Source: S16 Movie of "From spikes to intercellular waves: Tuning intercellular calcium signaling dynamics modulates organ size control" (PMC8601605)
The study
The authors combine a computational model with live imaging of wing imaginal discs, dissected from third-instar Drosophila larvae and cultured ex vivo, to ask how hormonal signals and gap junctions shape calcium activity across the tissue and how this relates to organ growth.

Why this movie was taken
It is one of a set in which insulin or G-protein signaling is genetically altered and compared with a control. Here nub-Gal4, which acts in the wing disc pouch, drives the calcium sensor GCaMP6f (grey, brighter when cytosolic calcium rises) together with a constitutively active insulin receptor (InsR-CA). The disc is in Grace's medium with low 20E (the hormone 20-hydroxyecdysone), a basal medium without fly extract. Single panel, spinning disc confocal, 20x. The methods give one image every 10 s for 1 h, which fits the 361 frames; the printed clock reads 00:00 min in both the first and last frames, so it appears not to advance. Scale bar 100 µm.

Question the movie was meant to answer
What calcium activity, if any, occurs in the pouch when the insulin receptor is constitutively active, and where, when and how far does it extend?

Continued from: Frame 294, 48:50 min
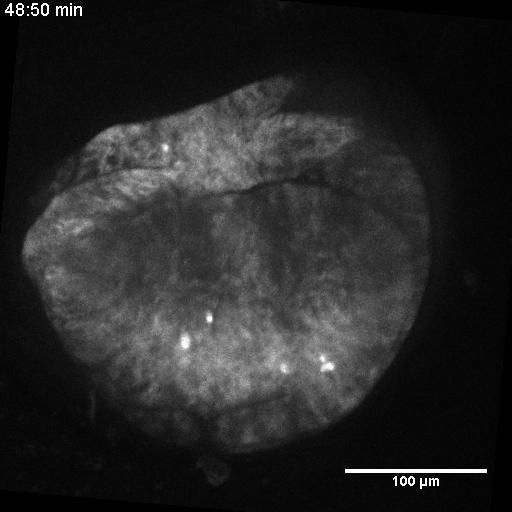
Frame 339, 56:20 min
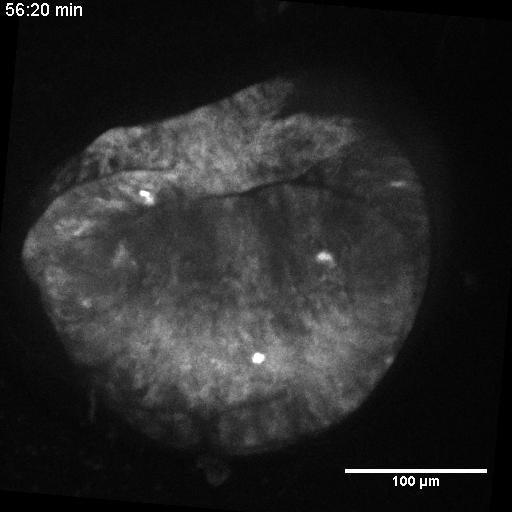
The pouch stays in its sparse regime: cells still start calcium releases at new sites, but few neighbours join. The spots seen at 48:50 were gone by 50:00. A mid-pouch site then fired three times, faintly at 50:30, again at 50:50 and most widely at 51:30–52:10, when its GCaMP6f signal reached about 25 µm; the pauses of under a minute suggest quick ER refilling and IP3 receptor recovery. A dense patch about 15 by 20 µm flashed at 51:20 in the half away from the fold and was off by 51:40. Toward one side, a loose, grainy cluster spread from 52:30 to nearly 40 µm at 53:10, the widest of the interval, and a second one about 25–30 µm across lit near it at 54:50–55:10.

Some sites refire. Cells beside the fold lit at 50:00 and again at 55:00, and the fold neighbourhood in the other half lit at 55:20. The whole tissue was then silent at 56:00 before several separate spots appeared by 56:20, so these were new starts rather than the tail of a wave.

Bright flashes argue against empty stores or a failing sensor. More likely, IP3 now seldom reaches the spreading threshold, though weaker gap-junction coupling is also possible. The active receptor thus coexists with weak recruitment, but its effect needs the control.

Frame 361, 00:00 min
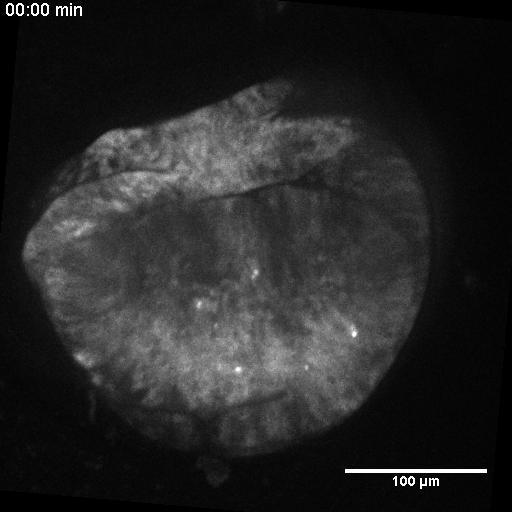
The pouch ends the hour in its sparse regime, still firing and occasionally recruiting a compact group of neighbours. The 56:20 releases had ended by 57:00. At 57:30 a spot near 10 µm fired in the half away from the fold, and at 57:40 a second spot lit about 25–30 µm to its fold side. The second one grew to about 20 µm by 57:50 and 30 µm by 58:10, about 0.5 µm/s, recruiting neighbours probably through gap junctions. No active cells bridged the two spots, so the second probably started separately. It was almost off by 58:40, fitting fast SERCA clearance.

A release beside the fold lit at 58:40 and broadened to about 20 µm by 59:00. As the fold edge dimmed at 59:20, cells some 25 µm further into the pouch brightened at 59:30 and were off by 59:50, so a weak relay into the pouch is plausible. One site in the folded tissue fired at 57:00 and again at 58:50–59:20, quiet in between. At the final frame (60 min; the clock wraps to zero), only scattered, mostly cell-sized spots and a marginal cluster remain.

Over the hour, the pouch with active receptor produced spikes, patches and limited waves without fly extract, most strongly around 21–34 min, but none spanned it. Attributing this to insulin signalling depends on comparing it with control discs.

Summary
The wing pouch is a coupled epithelium whose cells probably release ER calcium through IP3 receptors, share the trigger with neighbours through gap junctions, and recover as SERCA refills the ER. This machinery is known from other work [PMC4980486]; the movie shows only GCaMP6f. Cells fired from the start: brief spikes and small patches by 03:00, then a slow wave covering about 40 by 60 µm by 04:30. Local, shifting releases continued until 20:30. From 20:40 activity intensified: neighbouring groups merged into a band of 90 µm or more at 22:20, thinned to small groups by about 24:30, then resurged. A wave about 115 µm long at 26:30 narrowed into a band that crossed part of one half by 27:40, and its fragments helped form the three-patch row at 28:00. Firing next moved to the opposite half, where the largest connected release, roughly 100–120 µm, came at 29:40, and to mid-pouch and fold, where one site stayed active from 29:00 to 33:00. A last wave near 70 µm ran at 36:30–37:00. From about 41 min releases became sparse and mostly small, though a 45–50 µm patch fired by the fold at 46:20. Scattered spots remained at 60 min.

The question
Pouch cells with the always-active insulin receptor signal throughout the hour without fly extract, as single-cell spikes, multicellular patches and limited waves. Releases arise mid-pouch, at the margins, along the fold and in adjoining folded tissue. A first burst comes at 3–5 min and the strongest at 21–23 and 26–34 min, when up to about 15% of the tissue is active at once. Most reach 10–50 µm; the largest reach about 115–120 µm, in tissue roughly 290 by 260 µm, and none spans the pouch, although more than 80% of the tissue fires at some time. The frames at 22:20, 26:30 and 29:40 show the widest releases; the first and last show sparse spots. The clock does advance, resetting at 60 min.

The paper's companion movies in the same medium help with cause. The unmanipulated control disc (S13) shows no comparable release in the hour, the disc labelled control with ryanodine receptor knockdown (S15) only rare small spikes, and the dominant-negative receptor disc (S17) only a few small, brief spots. The strong activity here is therefore consistent with receptor signalling raising calcium release. One disc per genotype, and a larger disc here, mean it is not proven.

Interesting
1. Activity clusters into bursts, then thins from a mean of about 5–6% of tissue at 20–40 min to 0.5% in the last ten. Steady baseline fluorescence and bright late flashes argue against bleaching or generally empty stores, so IP3 production may have fallen or coupling weakened. The pattern is clear in this disc; its cause is not. Test: replicate discs, an IP3 reporter, and late addition of fly extract.

2. Fronts moved at about 0.3 µm/s early (04:30) and 1–2 µm/s later (23:00–28:00), around the 0.5–0.8 µm/s reported for other slow wing disc waves and bursts [PMC4980486]. Faster relay could reflect more IP3 or better-recovered receptors. Moderately sure of the difference, as 10 s sampling and separate starts blur speeds. Test: faster imaging, with Innexin 2 or IP3 receptor knockdown.

3. Reach, not initiation, seems limiting. With Gαq overexpressed (S18), broad areas of the pouch light together in the same medium, so the tissue can carry wider activity than seen here. Elsewhere, losing Innexin 2 leaves sparkles in single cells or small groups [PMC4980486], so either modest IP3 or partial coupling could hold waves short. Test: raise IP3 by uncaging in this genotype, and measure dye spread through gap junctions.

4. Some neighbourhoods refire irregularly, notably by the fold (around 13:00, 15:30, 20:30, 30:30 and 46:20), while cells behind waves stay dark for a time. Local differences in phospholipase C activity, mechanical strain at the fold, or recovery could explain this. Fairly sure of refiring, less so that the same cells are involved. Test: track cells with a membrane marker, and locally uncage IP3 at measured delays after firing.

